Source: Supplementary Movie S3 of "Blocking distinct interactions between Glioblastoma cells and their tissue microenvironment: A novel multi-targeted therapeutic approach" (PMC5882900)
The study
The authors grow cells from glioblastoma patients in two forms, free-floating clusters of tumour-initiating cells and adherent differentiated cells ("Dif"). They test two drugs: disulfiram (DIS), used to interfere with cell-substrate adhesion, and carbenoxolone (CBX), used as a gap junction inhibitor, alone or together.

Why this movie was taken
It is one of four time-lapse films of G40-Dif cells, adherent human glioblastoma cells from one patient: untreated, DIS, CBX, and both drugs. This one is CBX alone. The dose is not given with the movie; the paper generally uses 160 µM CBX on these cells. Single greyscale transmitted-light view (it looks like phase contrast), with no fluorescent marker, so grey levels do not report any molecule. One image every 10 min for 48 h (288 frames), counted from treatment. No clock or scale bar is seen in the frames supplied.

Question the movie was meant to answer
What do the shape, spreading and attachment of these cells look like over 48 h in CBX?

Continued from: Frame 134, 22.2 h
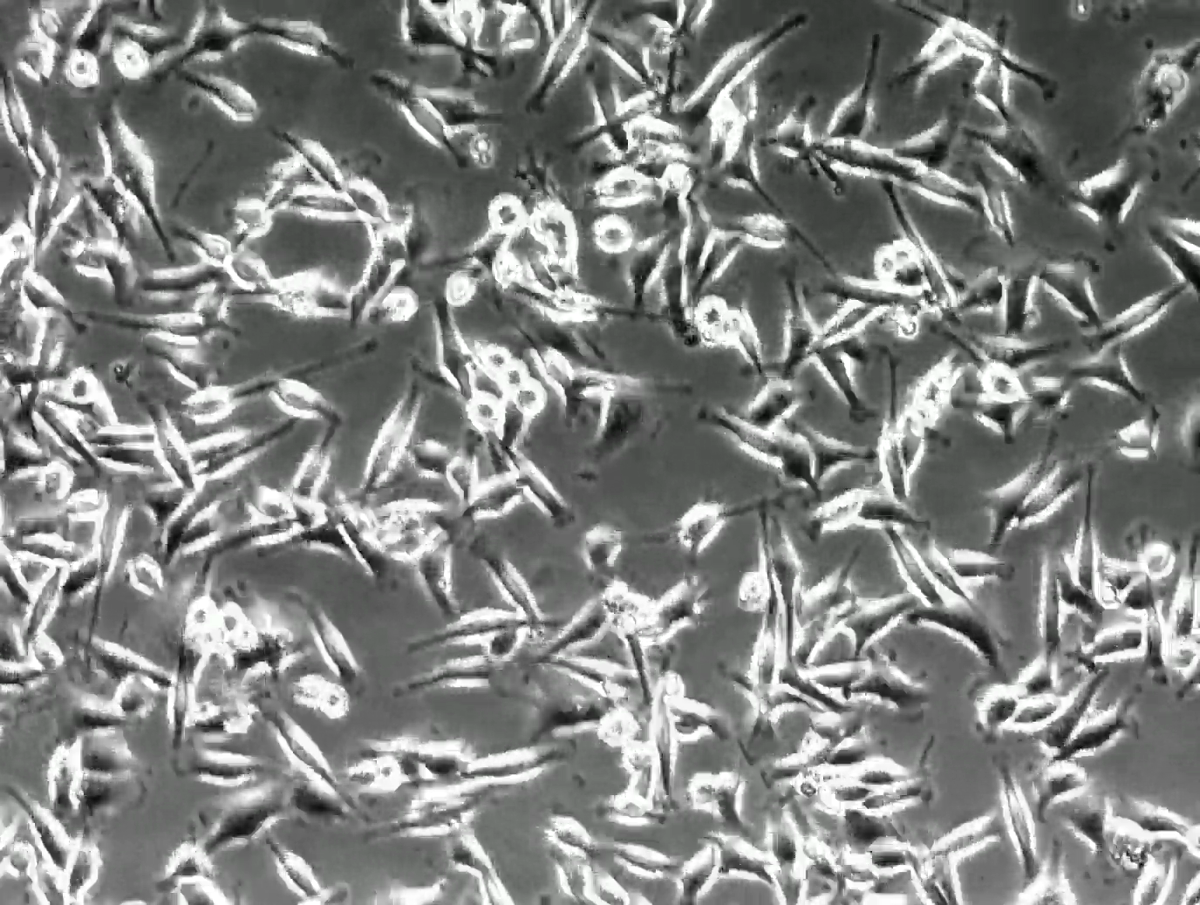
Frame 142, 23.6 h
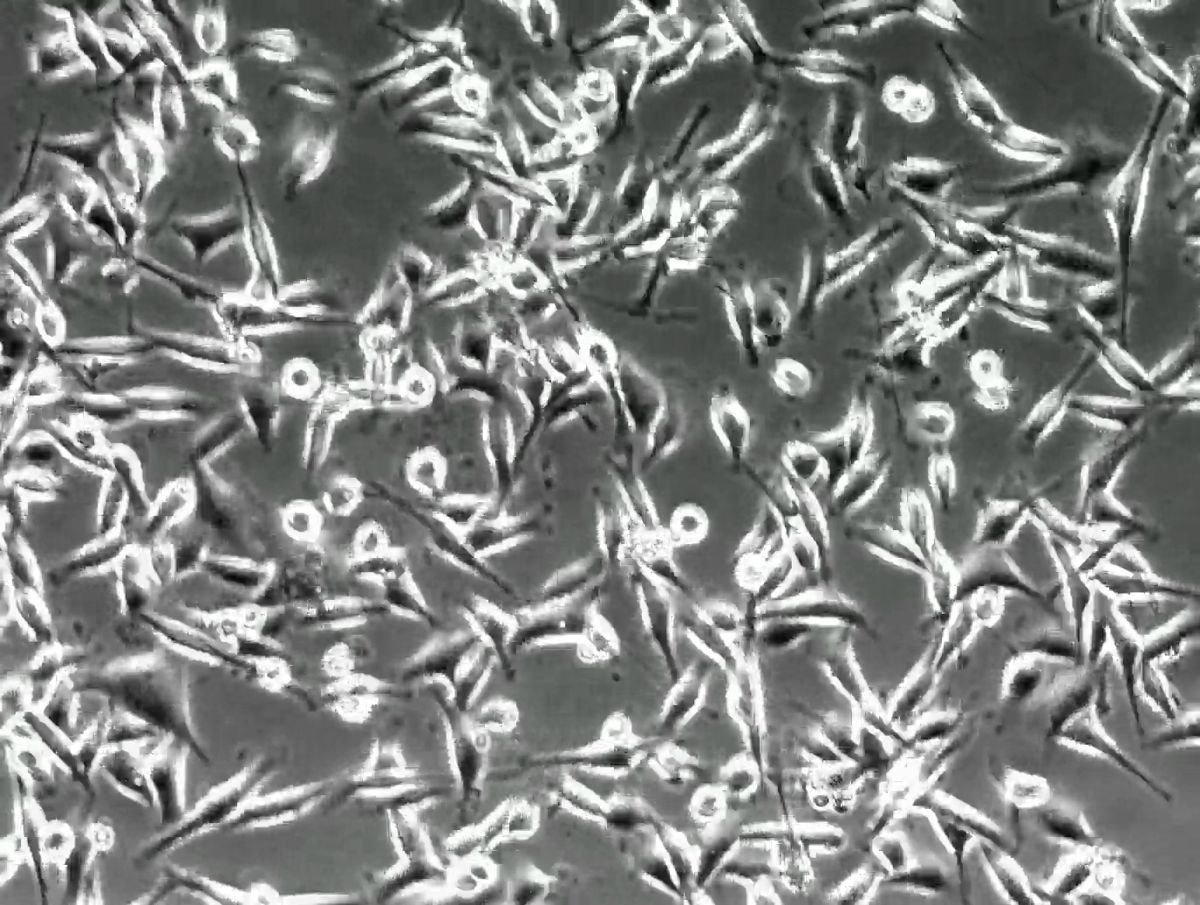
Under carbenoxolone at least one cell now divides almost unambiguously. In the upper right, an isolated cell is rounded by 22.7 h, holds nearly the same place as a smooth sphere and becomes a tight pair by 23.6 h. With no neighbour nearby to join it, this is most likely cytokinesis, about an hour after rounding.

The knot of four spheres near the centre breaks up within half an hour, leaving mostly elongated cells, consistent with respreading. The near-closed ring opens into long chains over the same time. Just above the knot, where rounded cells had gathered, a new granular clump appears by about 22.9 h and spindles converge on it. Local death or piling-up could explain it.

The older central clump shifts upward by more than a cell width, so I overstated its immobility; attached living cells are probably tugging it. In the lower left, a broad, flat triangular cell shows that extensive spreading remains possible. General detachment is still absent.

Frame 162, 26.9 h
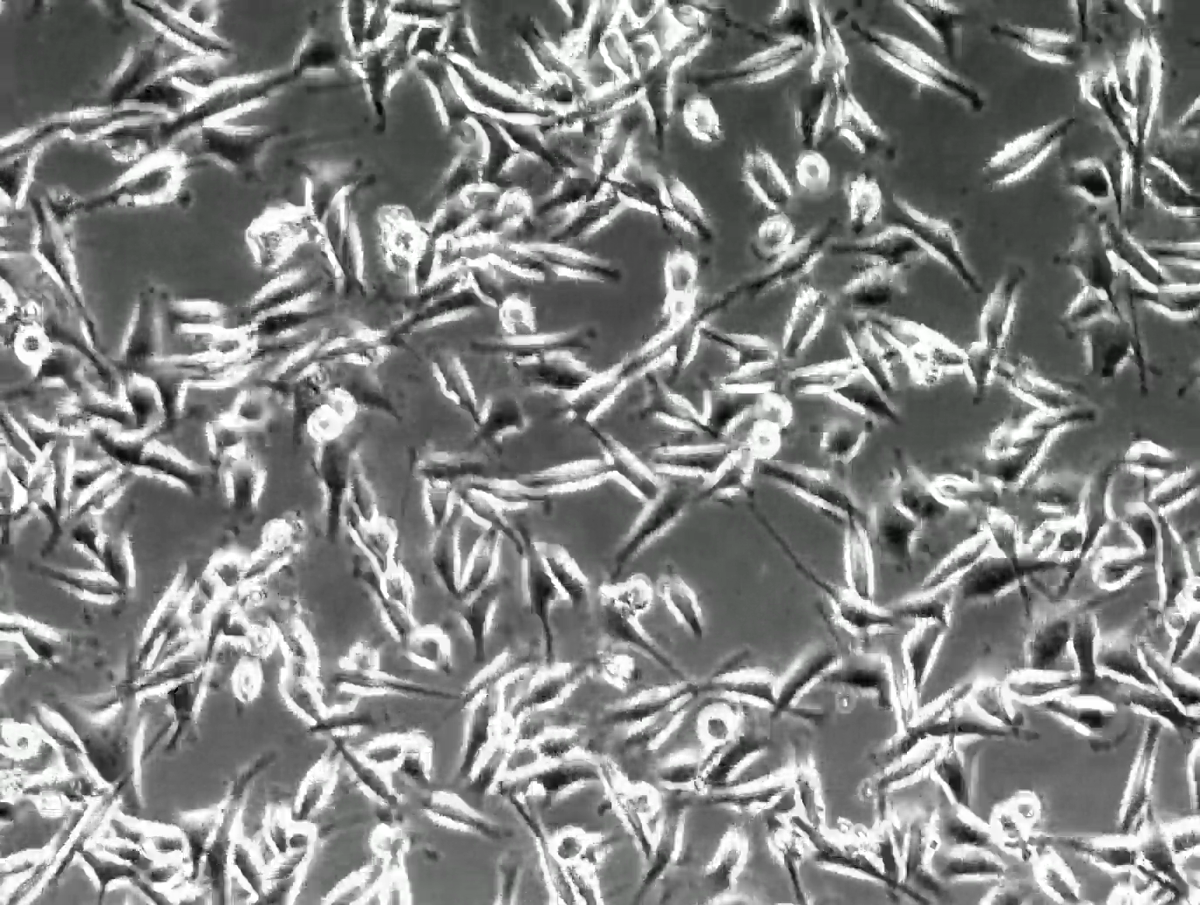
Division continues more than a day into carbenoxolone, now with two clean examples in the same half hour. A sphere alone on open substrate right of centre at 26.4 h, and another left of centre, are each replaced at nearly the same spot by a tight pair at 26.9 h, as expected of cytokinesis. The upper-right pair from 23.6 h is no longer evident by 24.8 h, when elongated cells occupy that area; its daughters probably respread. Rounded cells are no more common overall, so adhesion is being regained as well as released.

Between these divisions, spindles align side by side near the centre, then reform as longer chains while bare substrate opens below. Contact and traction still organise the population transiently.

The central refractile clump is pulled about. It rises a little further by about 24 h, then slides back down by roughly two rounded-cell diameters by 26.3 h, stretching as it goes, so it ends close to where it began two hours before this interval. Debris or dying cells dragged one way and then the other by attached neighbours would fit. The dark granular body left of centre travels several cell widths toward the top. I was too quick to treat it as stationary: it may be a living, vacuolated cell or one carrying debris.

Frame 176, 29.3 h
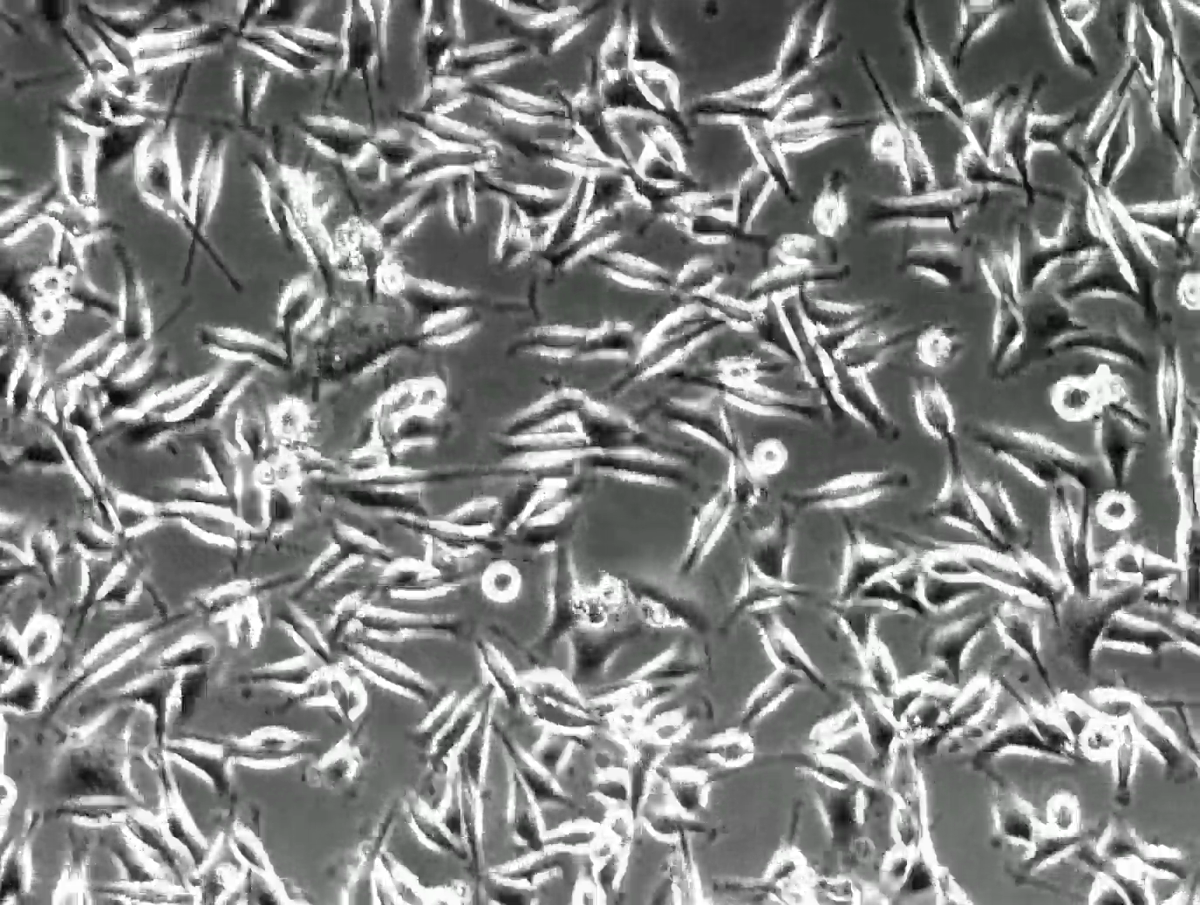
Spreading, the most demanding step of adhesion, still works 29 hours into carbenoxolone, at least in some cells. The dark granular cell left of centre cycles between compact and spread. Compact just before 27.3 h, it is already broad and flat at about 27.4 to 27.6 h, draws in to a compact, granule-filled body by 27.8 h, and flattens again into a thin sheet by 28.9 h, if I follow it correctly among moving neighbours. It never becomes a smooth refractile sphere. That supports a living cell whose adhesions and cortical tension keep changing; its granules could be vacuoles or engulfed debris. Broad, flat cells also lie at lower left and on the right, so spreading is not lost, although most cells remain narrow spindles.

The pair left of centre at 26.9 h elongates by 27.3 h and is no longer recognisable by 27.8 h, consistent with daughters respreading within an hour.

Of the two bright clumps in the upper left, one is drawn out into an elongated granular body by 27.4 h, so it is either a living cell reattaching or debris carried by a spindle. The other keeps its place and loosens into small refractile spheres, suggesting fragmenting dead cells. Similar spheres stay near the centre, now beside a flattened cell. Death therefore looks local, while most neighbours remain attached spindles.

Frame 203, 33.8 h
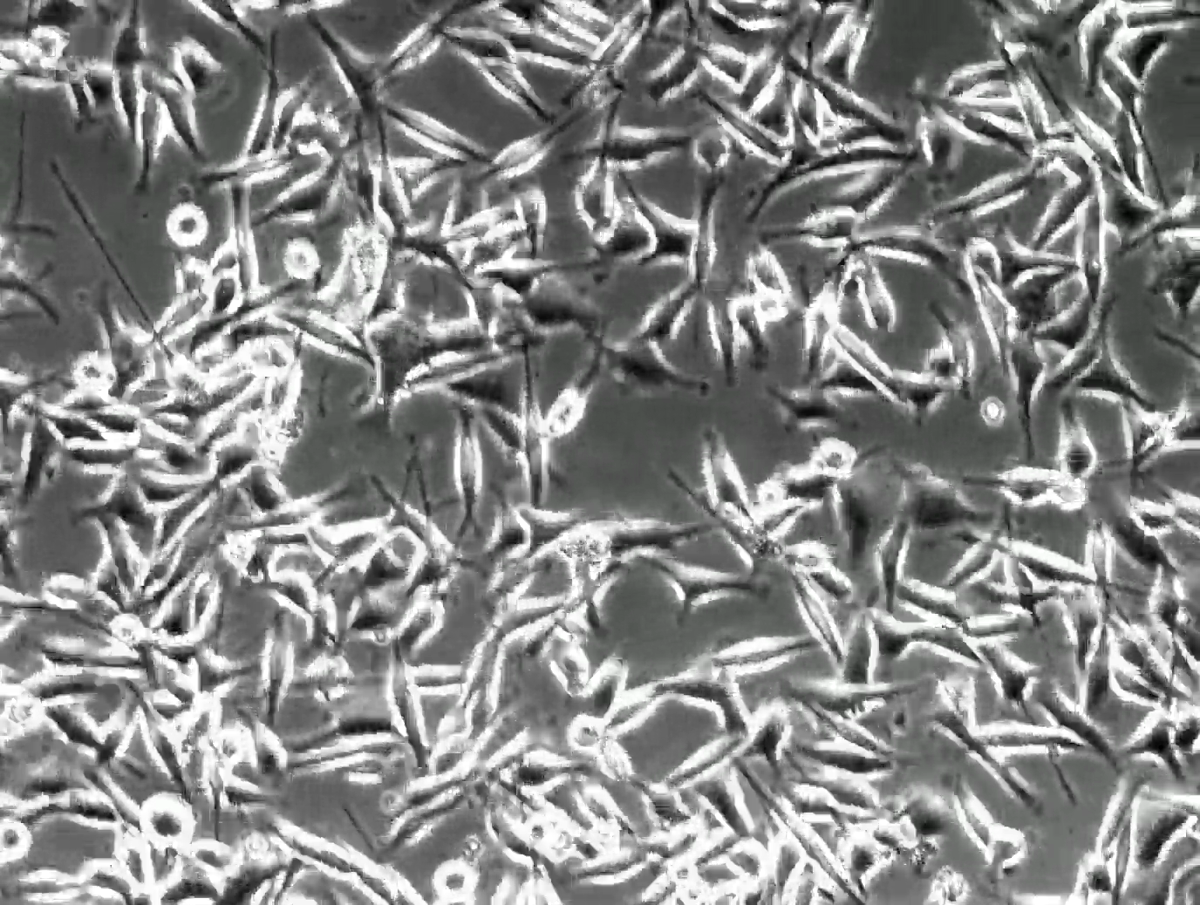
Under carbenoxolone the cells keep redistributing without detaching en masse. Spindles in the left half pack into a dense, overlapping group by 33.8 h, while bare substrate opens beside it and across the centre. Mutual traction and cell-cell adhesion probably pull them together. Several cells bordering the central gap take triangular or branched shapes, with tips reaching into or along it, so spreading persists.

Most rounding still looks reversible: two touching spheres in the left half at 30.8 h lie side by side at 31.4 h, and elongated cells occupy that area by 32.3 h. One case differs. A smooth sphere on open substrate right of centre, already round before 29.3 h, stays single and within about one or two cell diameters until roughly 33.4 h. If it is one cell, that is too long for ordinary mitosis, so mitotic delay, weak attachment or death is likely there.

The dark granular cell stays in one neighbourhood, narrowing and flattening again, which supports a living, contractile cell. The refractile clump just above it barely moves, favouring death or debris there. At the left, a long, straight process is not simply an anchored tail: its tip draws back by almost a cell diameter at 33.3 h, then advances again over bare substrate while cells crowd its base, so the process lengthens from both ends. That fits a protruding, searching process, though its contents are unknown.

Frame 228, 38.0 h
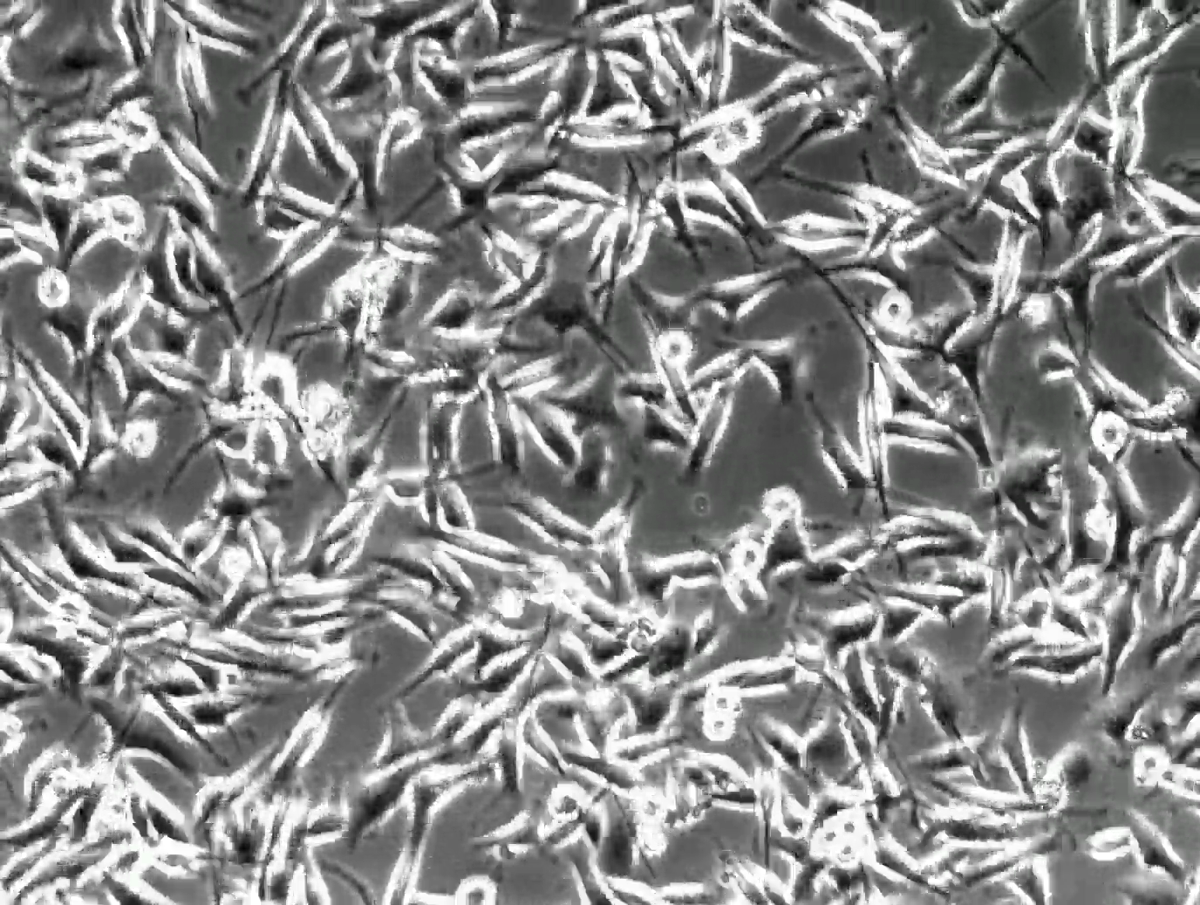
The cells now invade the open substrate as a loose group, so directed spreading still works 38 hours into carbenoxolone. Along the upper edge of the central gap, spindles line up side by side by 35.1 h, tapered ends pointing into the bare area. By 36.6 h a tongue of cells occupies part of the gap, which is smaller by 38.0 h. Contact inhibition of locomotion, steering cells away from crowded neighbours, could drive this, as could random crawling into free space.

The bare upper-left area fills too. Its long process first keeps growing, its tip advancing until about 34.3 h as its base is carried away, then shortens from the tip within half an hour and is gone by 35.1 h. A process that extends and collapses fits a dynamic protrusion better than a passive tail. Beside it, the single sphere seen at 33.8 h becomes a pair by 34.0 h and the two halves move apart, as in cytokinesis. Lower left, spindles pack into nearly parallel streams, as elongated cells often do when crowded; this needs contact, not necessarily coupling.

Within the tongue, a sphere at 36.6 h becomes a pair by 37.0 h, suggesting division, though a single sphere remains at 38.0 h. At the gap's lower edge, another cell stays round or nearly round from about 34.6 h to the end of the interval, over three hours, riding on a spindle; delayed mitosis, weak attachment or death is possible there. General detachment is still absent.

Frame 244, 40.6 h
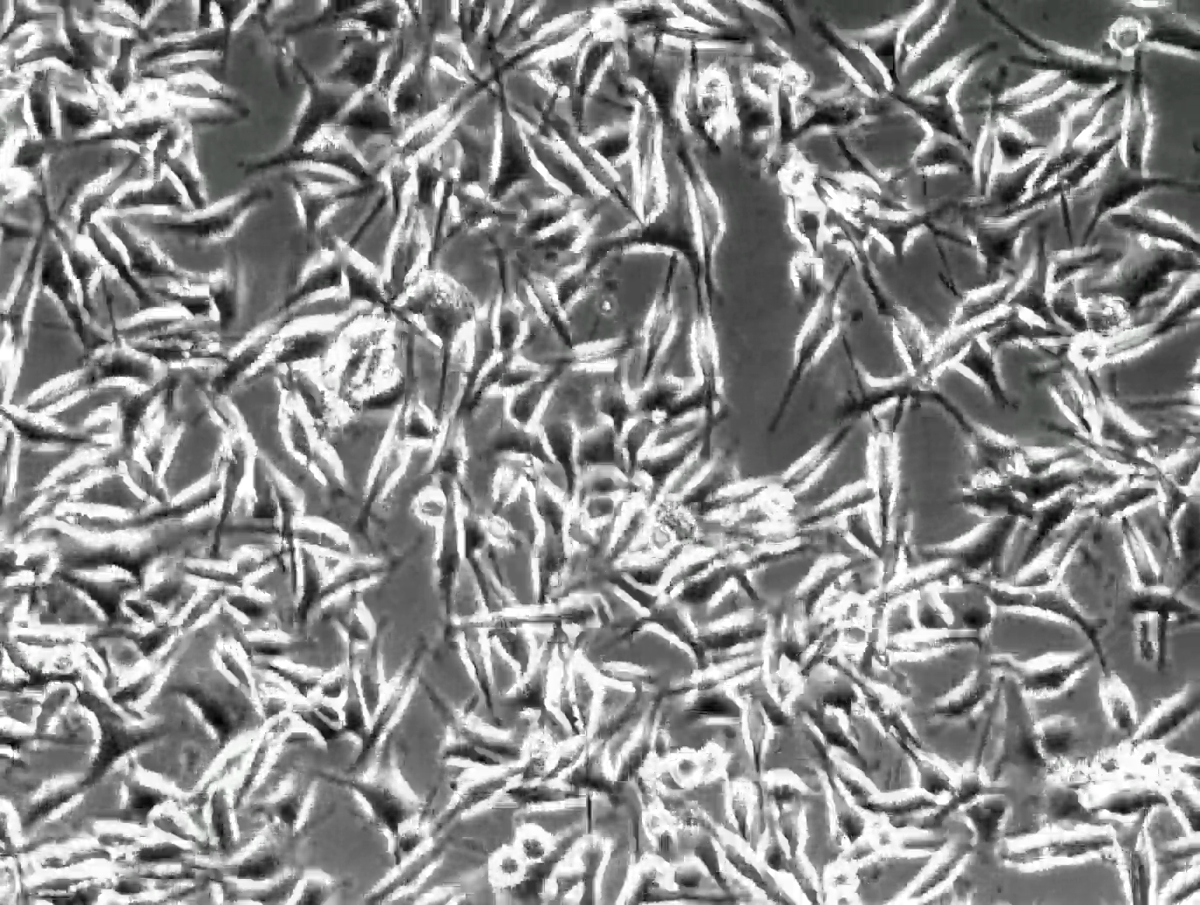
Forty hours into carbenoxolone, the cells keep exchanging occupied and bare substrate, so traction and adhesion turnover continue. Cells pack into the lower central gap while spindles above it separate. By 40.6 h they leave a narrow channel bordered by long cells stretched along its edge, as if held under tension between anchored tips. The lower-left gap widens by 38.8 h and is mostly occupied by 40.6 h.

In the upper left, the two bright granular clumps merge into one elongated mass by 39.3 h, then round into a compact cluster by 40.6 h. Neighbours' traction could have compacted debris and dying cells, though living cells aggregating would look similar. Beside it a granular cell is still attached.

At the old gap's lower edge, the rounded cell is present at nearly the same place in each image until about 40.2 h, turning grainier as spindles gather around it. Counted from its first clear rounding, that is more than five hours without an evident pair. If it is one cell, this is far too long for ordinary mitosis and favours mitotic arrest, failed respreading or slow death. It remains local: most cells are attached spindles.

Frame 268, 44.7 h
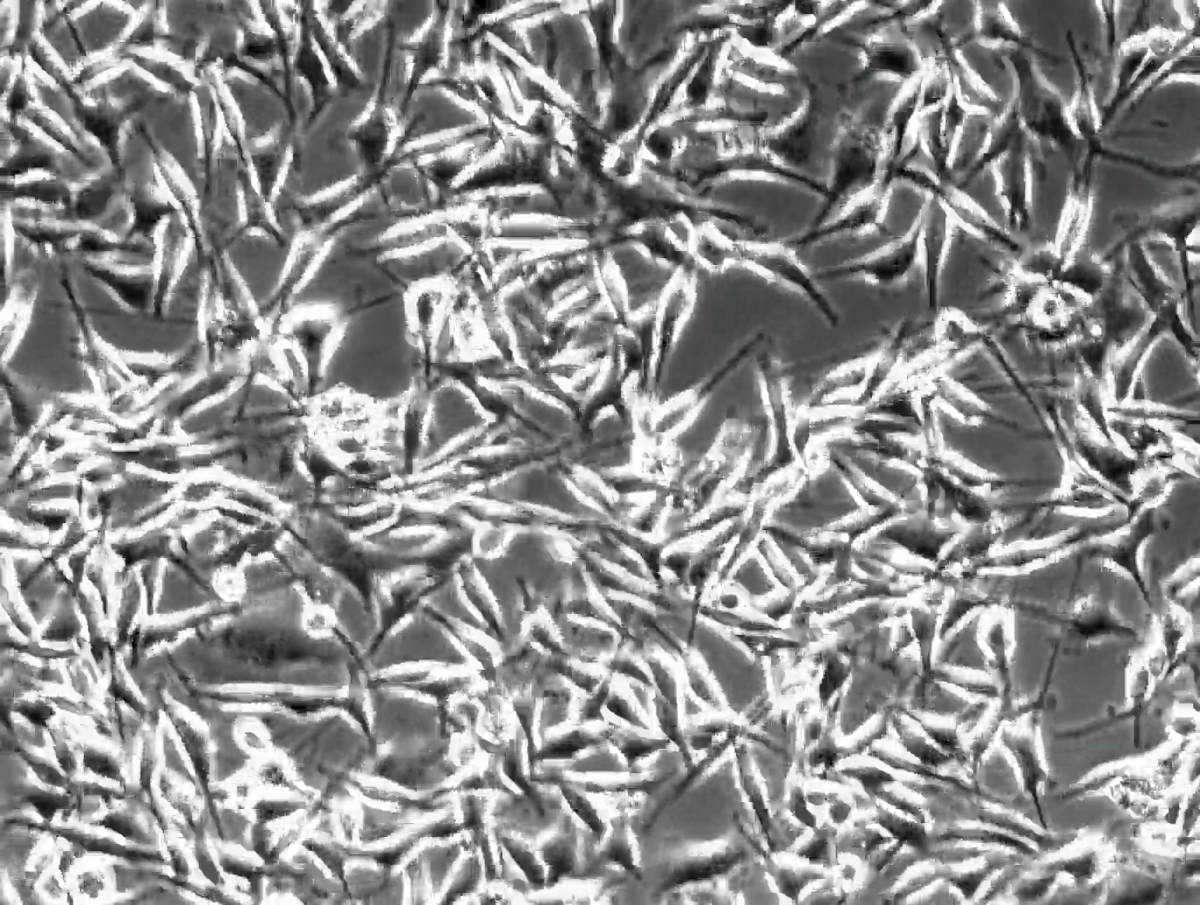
The cells are still remodelling bare substrate at nearly 45 hours, and traction between anchored tips appears to reshape the gaps. At 41.3 to 42.6 h, spindles stretch along and across the narrow channel, some drawn thin. A diagonal chain bridges it by 43.3 h, then breaks apart by 44.7 h, leaving an oblique gap with tapered tips pointing in. Along its lower side, cells pack into nearly parallel bands, so alignment and contact persist under carbenoxolone.

In the lower left, a very broad, thin cell with little halo is visible from 43.3 h, so extensive spreading is still possible late on.

The rounded cell at the old gap's lower edge is no longer distinct by 42.6 h. It may have divided, respread or moved, so permanent failure to respread is not established. On the right, a sphere at 42.6 and 43.3 h looks two-lobed at 44.0 h, but a sphere among ragged material lies there at 44.7 h; blebbing or death is as likely as division. Such cells remain a minority.

